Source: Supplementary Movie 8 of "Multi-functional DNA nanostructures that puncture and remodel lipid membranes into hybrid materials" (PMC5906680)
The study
The authors use fluorescence microscopy to examine how small synthetic DNA pores carrying cholesterol anchors interact with artificial lipid bilayers. The system is cell-free: a DOPC membrane on a polymer cushion over glass (polymer-supported membrane).

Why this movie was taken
It is a fluorescence recovery after photobleaching (FRAP) experiment on an isolated lipid nanotube lying on the planar membrane. The membrane was doped with the lipid dye Oregon Green 488 DHPE (green, reports lipid) and incubated for 10 min with 5 nM of the three-cholesterol pore NP-3C, labelled with Alexa Fluor 647; only the green lipid channel appears to be shown. The nanotube was selectively bleached with the laser, then imaged by confocal laser scanning microscopy. Single panel. The legend gives 1.2 frames per second; the printed clock reads 263 s in the last usable frame, and the first has no clock. It is not stated whether playback frames were skipped. Scale bar 5 µm.

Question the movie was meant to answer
What happens to lipid fluorescence in the nanotube and the surrounding membrane after bleaching, and is the tube's lipid connected to the planar membrane or separate from it?

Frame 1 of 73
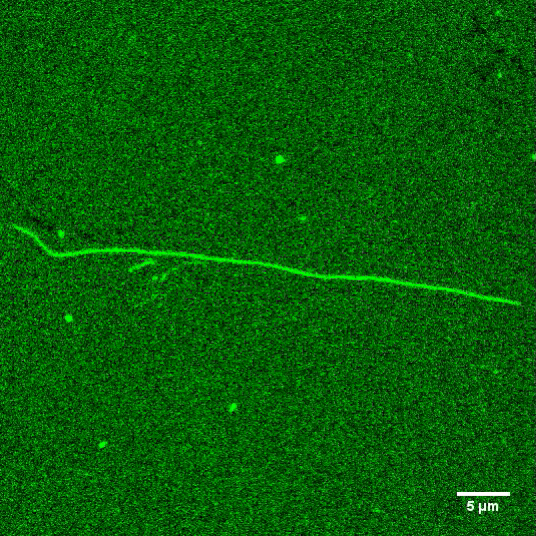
The system is a cell-free DOPC bilayer resting on a polymer cushion, whose lipids should diffuse laterally, typically at a few µm² per second in fluid DOPC. Oregon Green 488 DHPE, a lipid carrying the dye on its headgroup, reports where the lipid is. NP-3C pores hold onto the bilayer by three cholesterols, but their Alexa label is not shown, so this frame cannot say where they sit.

The membrane is still unbleached. Labelled lipid covers the plane apart from small dark patches near one end of the tube and in a far corner, probably lipid-poor defects, and one continuous nanotube about 50 µm long lies on it. The tube outshines the plane probably because its curved wall stacks more bilayer into the optical spot; its true diameter is likely below the resolution limit. A bright piece 2 to 3 µm long and a dimmer curved thread beside it are probably other tubules, and the scattered bright spots are probably vesicles or lipid clumps.

Bleaching will destroy dye in the tube without removing lipid. If tube and plane share a continuous bilayer, intact dye should diffuse in and restore the tube; if the tube is sealed off, it should stay dark while the bleached plane beneath refills. Slow recovery alone would be ambiguous, since a narrow neck or a long path from the ends would also delay it.

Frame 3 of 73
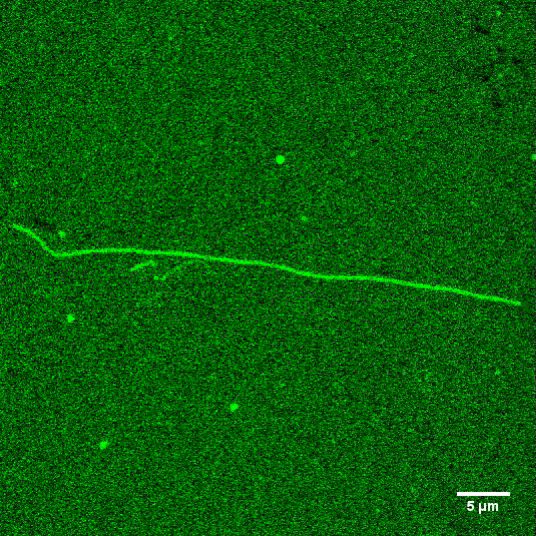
The membrane is still at its unbleached baseline. Oregon Green lipid remains in both plane and tube with no clear loss, so nothing yet tests whether they are connected.

The nanotube keeps its contour, down to the sharp bend near one end. A free fluid-bilayer tube would be expected to wriggle thermally between scans, so this one is probably held to the underlying membrane along much of its length. Being held there does not show that their bilayers are continuous.

The short bright piece and the thin curved thread beside the tube also stay where they were; the thread looks more or less broken from scan to scan, but by no more than the noise of such a dim structure. It passes close under the main tube, and whether it joins it or only runs alongside is unresolved. The dark patches persist too, as expected for defects in the bilayer.

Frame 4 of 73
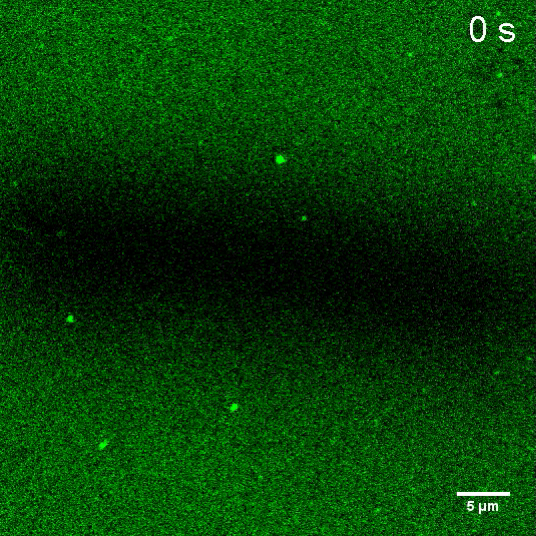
The bleaching laser has now destroyed Oregon Green dye in the nanotube and in the plane around it, and this is the recovery clock's zero. The tube and its side strands vanish into a dark band with a core roughly 10 µm wide, leaving at most a trace at the bent end. The lipids are almost certainly still there, only without working dye.

The band is far wider than the tube and fades gradually into bright membrane. In a fluid bilayer, this is expected if bleached and intact lipids trade places during the bleach, although stray laser light could also widen it. A small spot about 5 µm from the tube stays bright while the plane around it dims, which favours diffusion and suggests a vesicle whose lipid does not mix freely with the plane. A spot closer to the tube's bend keeps only about a third of its signal above the plane, probably because it was bleached directly.

Tube and plane are both dark, so their connection remains untested.

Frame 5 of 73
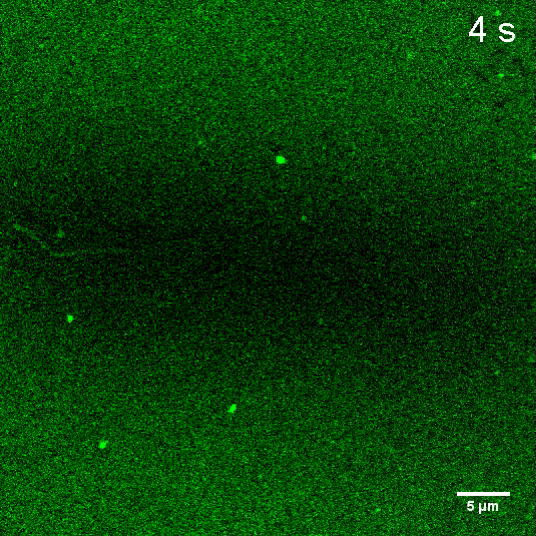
Lipid in the plane is mixing by diffusion, and the nanotube is regaining dye from one end. Four seconds after the bleach, the dark band has become shallower and its edges blurrier, while the membrane just beside it has dimmed slightly. Intact lipid is moving in as bleached lipid moves out, which confirms that the plane is fluid.

The trace at the bent end has grown into a thread about 10 µm long, strongest near the bend and fading toward the tube's middle. Its old contour is back, so the tube survived bleaching. Entry of intact lipid at or near this end, followed by diffusion along the wall, would give this gradient and roughly this distance for fluid DOPC.

The source is unresolved: it could be a junction with the plane or an unbleached reservoir beyond the bend. Exchange all along the tube is not excluded, because the plane is also brighter at this end. The rest of the tube remains undetectable, so the connection is suggested but not yet shown.

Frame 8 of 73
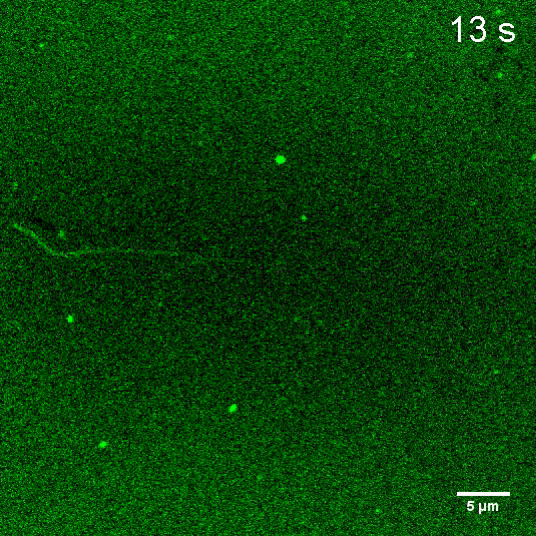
Intact lipid is spreading further along the nanotube from its bent end, while lateral diffusion keeps refilling the plane. Between 4 and 13 s, the length of tube carrying visible dye goes from about 10 to some 15 to 20 µm, still brightest around the bend and faintest at its leading edge, which lies close to the noise. That distance suits lipid diffusing along the wall at several µm² per second.

The centre of the bleached plane has climbed to nearly half its starting level, though it is still clearly darker than membrane some 15 µm away. The bent end rises in step with the plane beside it, both from about a third to nearly half of their starting levels. The tube's far half stays near zero although the plane beneath it has refilled almost as much. If lipid exchanged all along the tube, this half should be brightening too, so entry at or near the bent end now looks more likely. Whether the source is the plane or unbleached tube remains open.

The spot beside the bend has already regained most of its signal, so it exchanges lipid with its surroundings. A new spot, not seen before the bleach, brightens on the flank 4 to 5 µm from the tube, perhaps a lipid bud. A narrow patch beside the bent end stays dark, supporting a lipid-poor defect.

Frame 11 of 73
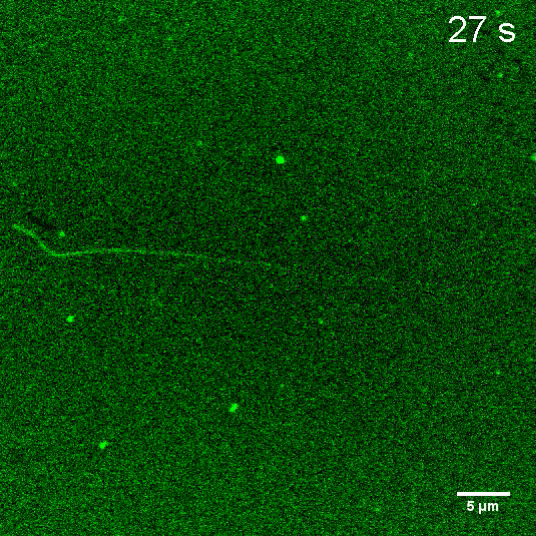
Intact lipid keeps diffusing along the nanotube from its bent end, while the plane goes on refilling around it. Between 13 and 27 s the stretch of tube with readily visible dye grows from about 15 to 20 µm to about 26 µm, still fading toward its leading edge. With about 10 µm at 4 s, this roughly follows the square root of time, as expected for diffusion along the wall rather than flow at constant speed.

The plane's bleached centre reaches nearly 60% of its starting level but is still visibly darker than the membrane outside. The bent end has kept pace with the plane next to it, yet the tube's far half has regained only about a tenth of its dye, and the last few µm almost none. The tube wall is therefore probably separate from the plane over most of its length, and no entry is visible from the opposite end. The bent end's close match to the local plane favours a junction there, though unbleached tube beyond the field is not excluded.

The thin side thread is also regaining dye, faintly, and it is ahead of the main tube where the two run closest. It is therefore probably refilled from the plane rather than through the tube.

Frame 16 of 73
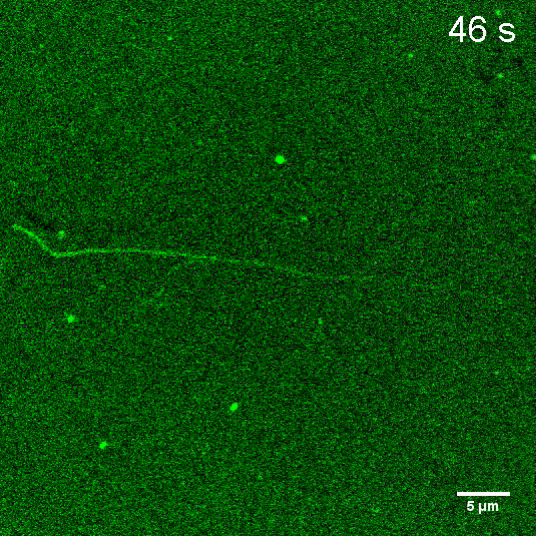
Intact lipid has diffused well past the middle of the nanotube, and a faint trace has now reached its far end. Between 27 and 46 s the readily visible stretch grows from about 26 to 35 µm, with its edge flickering between scans. A square-root-of-time law predicts about 34 µm, so diffusion along the wall still fits. The tube also brightens behind this edge, as expected if a source at the bent end keeps supplying dye.

The last 10 µm of tube has regained only about a tenth of its dye, although the plane around it is back to about 70%. This contrast is the clearest sign so far that the wall does not share lipid with the plane along its length. The plane itself is not yet even: its bleached centre stays noticeably darker than membrane 15 µm away.

The thin side strand is now visible as a thread and has regained roughly three-quarters of its dye, against about half in the tube beside it. A branch fed through the tube should lag behind it, so the strand probably has its own link to the plane and only passes close to the tube.

A second spot that was absent before the bleach is brightening near the strand, and the first continues to hold dye. Both may be lipid buds joined to the plane.

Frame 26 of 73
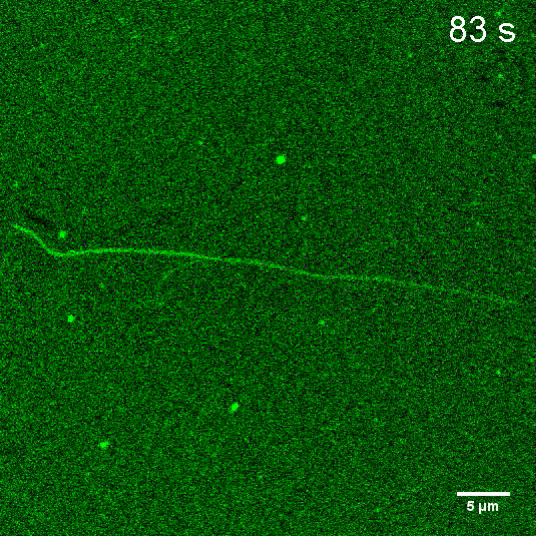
Intact lipid now visibly labels the nanotube to its far end. The last 10 µm rises from about a tenth of its starting signal at 46 s to about a fifth at 64 s and 30% at 83 s, when the whole 50 µm can be followed. Square-root-of-time spreading predicts about 47 µm at 83 s, so diffusion along the wall still fits. The far end lights up last and stays faintest, which argues against an open junction with the plane there: the plane around it is already back to more than three-quarters.

The bent end does not dim as lipid spreads away from it; it keeps brightening slowly, in step with the plane beside it. A short unbleached stub would be depleted, so a large reservoir is more likely, with the local plane the simplest candidate, although the junction itself is not resolved. If the far end is closed, dye should now build up there and flatten the gradient.

The side strand appears as a faint arc at 64 and 83 s; its coming and going between scans is within the noise, so it need not be moving. The plane's bleached centre is still filling slowly, as expected for a wide band refilled from outside.

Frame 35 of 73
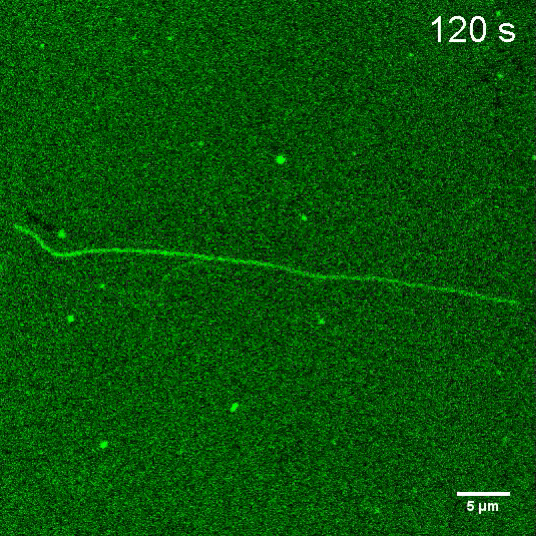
Intact lipid is now filling the nanotube's far half, and the gradient from the bent end is flattening. At 83 s the last stretch was a broken, barely visible thread, but by 106 to 120 s it is continuous and clearly brighter than the plane. The last 10 µm goes from about 30% to half of its starting signal, while the bent end is near 90%.

This gradual rise is what a far end with no outlet would give, since lipid diffusing in has nowhere further to go and accumulates. For a 50 µm tube fed from one end, it needs lipid moving along the wall at roughly 10 µm² per second. That is faster than the 3 to 4 µm² per second that fits the refilling plane here, and close to the 7 µm² per second reported for DOPC on another polymer cushion (PMC5449062). The tube's lipid may feel less drag than the supported plane, although the display scaling makes this comparison approximate. Incomplete recovery need not mean an immobile fraction.

The bent end stays bright while supplying this extra dye, further favouring a large reservoir such as the plane, although the junction itself remains unseen. The side strand still shows only as a faint arc, and the plane's bleached centre continues a slow rise.

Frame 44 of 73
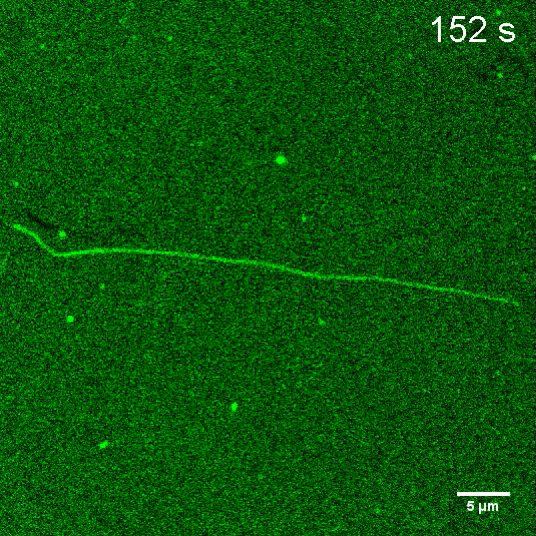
Intact lipid is still filling the nanotube from its bent end, but recovery has entered a slow phase. Between 120 and 152 s the far half goes from about 54% to 63% of its starting signal, while the last few µm remain faintest. As the gradient flattens, less dye diffuses down the tube, so this slowing fits a closed far end. The bent end stays near 90%, so its source is still not running down.

The side strand is easiest to see at 143 s and hard to see at 152 s, but such changes are within the noise of so dim a thread. Over successive scans it keeps one shape and place, running up close under the tube and then curving away again, which looks more like a neighbouring tubule than a branch.

The spot beside the bend remains bright, as does the spot near the strand that was absent before the bleach. The short bright piece that lay beside the tube before the bleach has not come back; it may have moved or collapsed, or it may be sealed from the plane and so stay dark. The adjacent dark patch remains unfilled, as expected for a bilayer defect. The plane shows little further change.

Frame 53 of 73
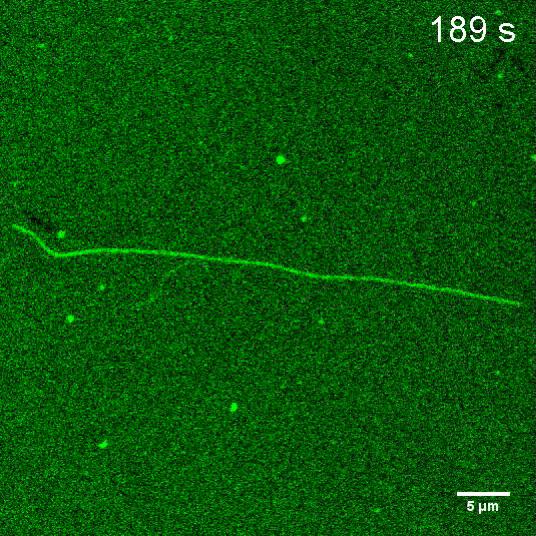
Intact lipid keeps topping up the far half of the nanotube, and the gradient along its wall is now shallow. At 152 s the last few µm were still faint and broken; by 189 s they form a continuous thread to the tip. The last 10 µm goes from about 58% to 70% of its starting signal, with the bent end near 95%. The change is gradual, as expected for the tail of diffusion in a tube with one closed end and lipid moving at roughly 10 µm² per second.

The side strand shows as a faint arc in several scans, including 170 and 189 s, always in the same place. Its crest runs about 0.6 µm from the main tube, some 18 µm from the bent end, and the strand then hooks away on the other side instead of ending on the tube. With its earlier, faster recovery, this favours a separate tubule passing close by, joined to the plane elsewhere, though a fine bridge between the two is not excluded.

The bent end and plane show no clear loss, so the supply is still not visibly depleted.

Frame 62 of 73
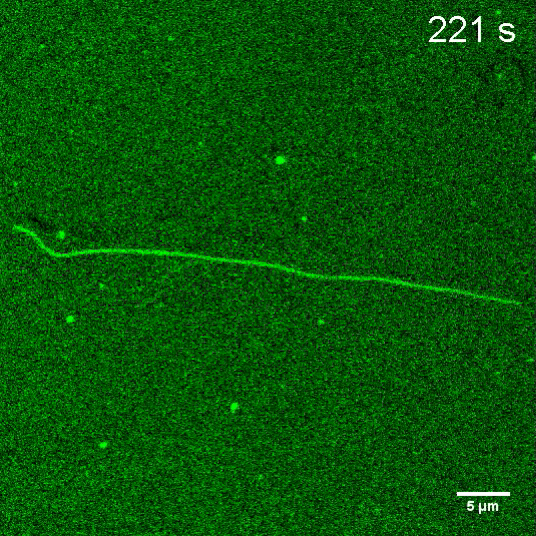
The nanotube's recovery has become very slow: between 189 and 221 s its far half gains only a few percent, from about 74% to 78% of its starting signal, and the last few µm show no change beyond the flicker between scans. The wall stays continuously labelled, with the tip still somewhat fainter than the middle. This suits the late tail of diffusion, when a shallow gradient drives little net dye down the tube. At roughly 10 µm² per second, a closed far end should rise by only about 7 percentage points here, partly offset by mild bleaching from the repeated scans.

The plane has also levelled off at about 90% of its starting brightness. The tube is therefore approaching the same level as the membrane that probably feeds it, rather than stopping short of it because much of its lipid is immobile.

The side strand is traceable as a broken arc in the same place as before, and its gaps vary only within the noise. The dark patch by the bend persists.

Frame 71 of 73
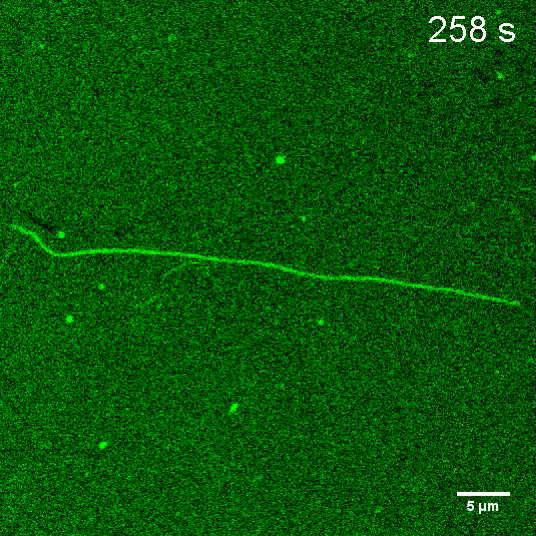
The nanotube is now in the flat tail of its recovery. Between 221 and 258 s, its wall stays continuously labelled from the bend to the far tip, and the far half rises slightly, from about 78% to 83% of its starting signal, while the bent end gains nothing more. This is how a tube fed at one end and closed at the other should finish.

The bent end remains close to its starting brightness relative to the plane, as it has since the first seconds of recovery. Together with the earlier spread from bend to tip, this best fits a bilayer joined to the plane at or near the bent end and separate from it along most of its length. A reservoir beyond the field is less likely, since it would have to mimic the plane's own recovery, but it is not excluded: the bent end lies only about 1 µm from the field's edge, and a faint thread enters from that edge 2 to 3 µm away. Slow exchange along the wall is not needed to explain the recovery but could add to it.

The side strand still holds dye in the same place, and the plane shows no clear change.

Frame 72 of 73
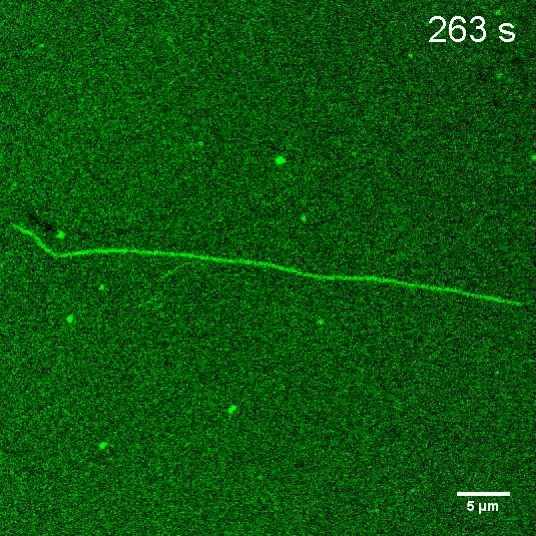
The nanotube stays in the flat tail of its recovery. Over these 5 s dye remains continuous from the bent end to the far tip with no change beyond scan-to-scan flicker, as expected when a closed tip should gain only about one percentage point. The side strand looks a little different from the scan before, but by no more than the noise, so it cannot be said to move.

Overall, the centre of the plane regained half of its recovery in about 18 s, whereas the far end of the tube needed about 100 s and was reached from one end only. The bent end rose together with the plane beside it. This best fits a tube wall separate from the plane along most of its length but joined to it at or near the bent end, although the junction is not resolved and an unbleached reservoir just outside the field could be missed. With NP-3C not shown, its role remains untested here.

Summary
The system is a cell-free, fluid DOPC bilayer on a polymer cushion, with a roughly 50 µm lipid nanotube lying on it. Oregon Green DHPE diffuses within each bilayer, so recovery after bleaching shows which surfaces share lipid. Before bleaching, the tube outshone the plane and kept its contour, probably because it was held down along much of its length. The bleach (0 s) darkened the tube and a broad band of plane without removing the tube.

The plane refilled by lateral diffusion at roughly 3 to 4 µm² per second: its bleached centre was back to nearly half by 13 s, 70% by 46 s and over 80% by 120 s, then levelled off. The tube regained dye from its bent end: the visible stretch was about 10 µm at 4 s, 26 µm at 27 s, 35 µm at 46 s and nearly the whole length by 83 s. This roughly follows square-root-of-time spreading, as expected for diffusion along the wall. The last 10 µm rose from a tenth of its starting signal at 46 s to half at 120 s, 70% at 189 s and nearly 80% at 258 s, which fits one closed end and lipid moving at roughly 10 µm² per second.

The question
The movie answers this partly. Both tube and plane recover, but differently: the plane's centre refills with a half-time of about 18 s, whereas the tube's far end takes about 100 s and is fed from one end. Frames 5–26 (4–83 s) show this best. At 46 s the plane is back to about 70% while the tube's last 10 µm is at about 10%, so their lipids are probably separate along most of the tube. The bent end instead rises in step with the plane beside it from the first seconds and never dims while supplying dye, which favours continuity with the plane at or near that end. Tubules that stay connected to the flat bilayer are known from other supported membranes (PMC9687397). The junction is not resolved, and an unbleached reservoir beyond the field's edge or slow exchange along the wall remains possible.

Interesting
1. The side strand is probably not a branch of the tube. It regains dye earlier than the tube beside it, in step with the plane, and its shape passes about 0.6 µm from the tube before curving away. A nearby bright piece seen before the bleach never returns, so it may have moved or may be sealed off. I am moderately sure of the first and unsure of the second; bleaching only the strand and imaging in three dimensions would test both.

2. Bright spots differ in lipid exchange. One beside the bend loses about two-thirds of its signal in the bleach and is nearly restored by 18 s, suggesting a bud joined to tube or plane. Two others, absent before the bleach, brighten throughout and may be growing buds; in the paper's Movie 6, some lipid spots carrying NP-3C also grow over about two minutes. Others stay bright while nearby plane dims, suggesting separate vesicles, though some may have been barely bleached. I am moderately sure of the first and less sure of the rest; bleaching single spots with NP-3C shown would test them.

3. A dark patch beside the tube's supplying end never fills. It could be a bilayer hole whose edge helped form or anchor the tube, or simply a coincidental defect. I have low confidence in any link; imaging tube formation from before NP-3C addition, with both channels and many tubes, would test it.

